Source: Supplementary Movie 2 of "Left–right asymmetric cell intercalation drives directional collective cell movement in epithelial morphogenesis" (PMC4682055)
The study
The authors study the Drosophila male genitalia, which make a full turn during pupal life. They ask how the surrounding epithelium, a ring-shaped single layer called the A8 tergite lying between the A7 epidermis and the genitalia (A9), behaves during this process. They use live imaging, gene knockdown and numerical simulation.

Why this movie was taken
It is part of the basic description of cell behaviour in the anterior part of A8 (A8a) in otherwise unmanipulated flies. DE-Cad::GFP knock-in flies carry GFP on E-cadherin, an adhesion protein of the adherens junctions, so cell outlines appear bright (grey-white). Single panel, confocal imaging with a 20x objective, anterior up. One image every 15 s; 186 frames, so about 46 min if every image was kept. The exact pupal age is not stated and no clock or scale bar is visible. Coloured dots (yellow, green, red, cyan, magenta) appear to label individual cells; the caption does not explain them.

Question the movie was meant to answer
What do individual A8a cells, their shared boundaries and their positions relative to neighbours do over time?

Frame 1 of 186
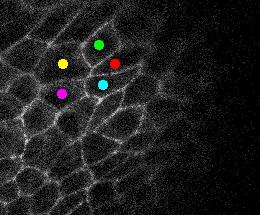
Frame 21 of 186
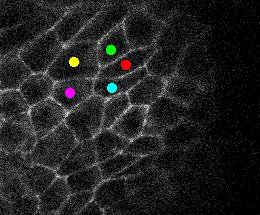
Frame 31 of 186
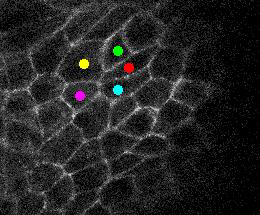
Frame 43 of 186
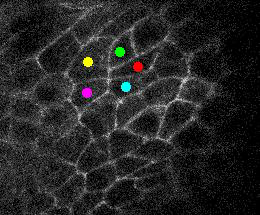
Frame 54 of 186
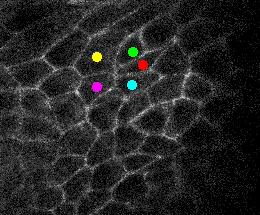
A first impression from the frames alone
Convergence along one diagonal comes first and extension along the other comes later, with a transient drop in local area. Marker positions show that the separation between the small trailing cell and the cell ahead of the large one roughly halves. Most of that loss occurs by about frame 117, after which it is nearly flat. The other diagonal, from the large cell to the posterior narrow cell, lengthens by about half, mostly after frame 117. The area enclosed by the four markers falls by about a third, reaches its minimum near frames 115-140, then partly recovers. If the patch were incompressible, the two diagonals should change together. The offset suggests a compressive phase followed by a release or extension phase, something a single T1 junction length would not show. The converging diagonal is also the one along which cells were stretched at the start. Markers are only approximate cell centres, and tissue tilt changes projected area.

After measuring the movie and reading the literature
One cell group narrows before it lengthens
In the single marked group of fly cells that swap neighbours, the group narrowed about 14 minutes before it lengthened and its visible area dipped by about a third, but one cell made up the recovery and only one of five other exchange sites showed the same sequence.

As a rule for A8a, the idea fails its main test. With one metric, the full sequence (narrow, dip, then lengthen with recovery) appears at 1 of 5 marked exchange sites in control Movie 3; two only narrow and lose area, and two do not fit. Across 23 overlapping discs the median lag is -3 min, the opposite sign. Dips with recovery occur in 7 of 23 control discs and in 10 of 17 in Myo-II knockdown, so the dip is not specific to normal myosin. Movie 5 is too weak to count.

In the marked group (1 of 1) the first reader's observation is real. Magenta and green halve their separation, 93% of it by frame 117; yellow-cyan has made 36% of its gain by then. The lag is about 55 frames, 14 min, and stays above zero for marker errors up to 2 px but not 3 px. Optical flow gives the same order, with area falling to 0.60-0.65 near frame 100 and ending at 0.75-0.80.

The interpretation needs narrowing. Outlines of five cells show that this is not one patch squeezed and released. Green and red more than halve by frame 117. Only green recovers, to 1.4 times its start, and its gain (+986 px) covers the whole five-cell rise (+924 px); the other four end below where they began. The cells meet at one vertex at about frames 85-100, and the magenta-green boundary is clear by 117-145. So the early phase matches closing the old contact and the late phase opening the new one. That match is seen; that green's swelling drives the opening is untested. There is no force, myosin or height signal, and projection on a curved tissue could supply part of the shared area drop, although it cannot make touching cells change in opposite senses.

The paper shows these cells in Fig. 3b and plots junctions shrinking then regrowing in Fig. 4n and Supp. Fig. 4. I found no cell area, diagonal distance or lag in the passages and figures opened. The nearest paper, on the germband, relates new-contact growth to area of the cells that share it and of those at its ends; green fits, magenta does not. What is left as new is one measured A8a event: a modest case of a known kind. Outlining the cells at many exchanges in 3D, aligned to contact formation, would decide whether site (69,53) and this group form a real subset.

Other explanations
(a) Marker placement: lag includes zero at 3 px error, but flow and outlines give the same order and dip. 7%. (b) Tilt, focus or curvature changing projected area: one 2D panel, about 107 px of travel, left side dims. For: 5 of 9 discs across the field have their minimum at frames 91-121, and dips occur in Movies 3 and 4, including Myo-II knockdown. Against: end ratios range 0.59-1.48, and touching green and red go opposite ways after 117. 20% as main cause of the shared drop; not testable without 3D stacks. (c) Collective compression then release: 4 of 5 cells show no clear return and it is not the rule elsewhere; site (69,53) fits it. 8%. (d) Wrong diagonal: yellow-red goes about 53, 40, 50 px, so net extension depends on using cyan; affects size more than order. (e) Green about to divide, or red about to leave the sheet: neither happens by frame 186; untested.

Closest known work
Nearest opened: PMC4775222 (passages; germband): new junctions grow in pulses; their length correlates mostly positively (156/220) with apical area of the two cells sharing the new edge and mostly negatively (143/220) with the flanking cells. Same kind: green swells after gaining contact with magenta. Against a match: magenta, the other cell sharing that contact, does not swell (873 to 713 px). Differs: about 2-min cycles, hundreds of edges, another tissue. PMC4682055 (source, opened): same cells, T1 and junction length. PMC5516087 (passages): vertex model of this rotation, T1s as a travelling wave; area only as an energy term in what I read. PMC5589913 and PMC7132776: abstracts only, area oscillation in germband and pulsatile actomyosin in pupal abdomen. Left as new: the measured lag and uneven area change in one A8a exchange.

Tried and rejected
Automatic watershed in the main movie leaked in yellow, green and cyan; hand-seeded outlines at seven frames replaced it. The first lag bootstrap was uninformative (-32 to 108 frames); area between curves replaced it. The first Movie 3 test used another metric (17 discs, median -2 min, 12 negative, 3 positive, 2 zero) and was rerun with the same metric. Cell outlines at two Movie 3 exchanges jumped between frames and are unusable, so the cell-area claim has no repeat. My earlier statement that stretch and narrowing coincide in Movie 5 rested on one disc setting and is withdrawn as firm. In the main movie all 6 of 9 discs where a lag could be computed were positive (28-392 frames), but they overlap, some have tiny strain, and 3 gave no extension. Movie 9 and the simulations were not measured.

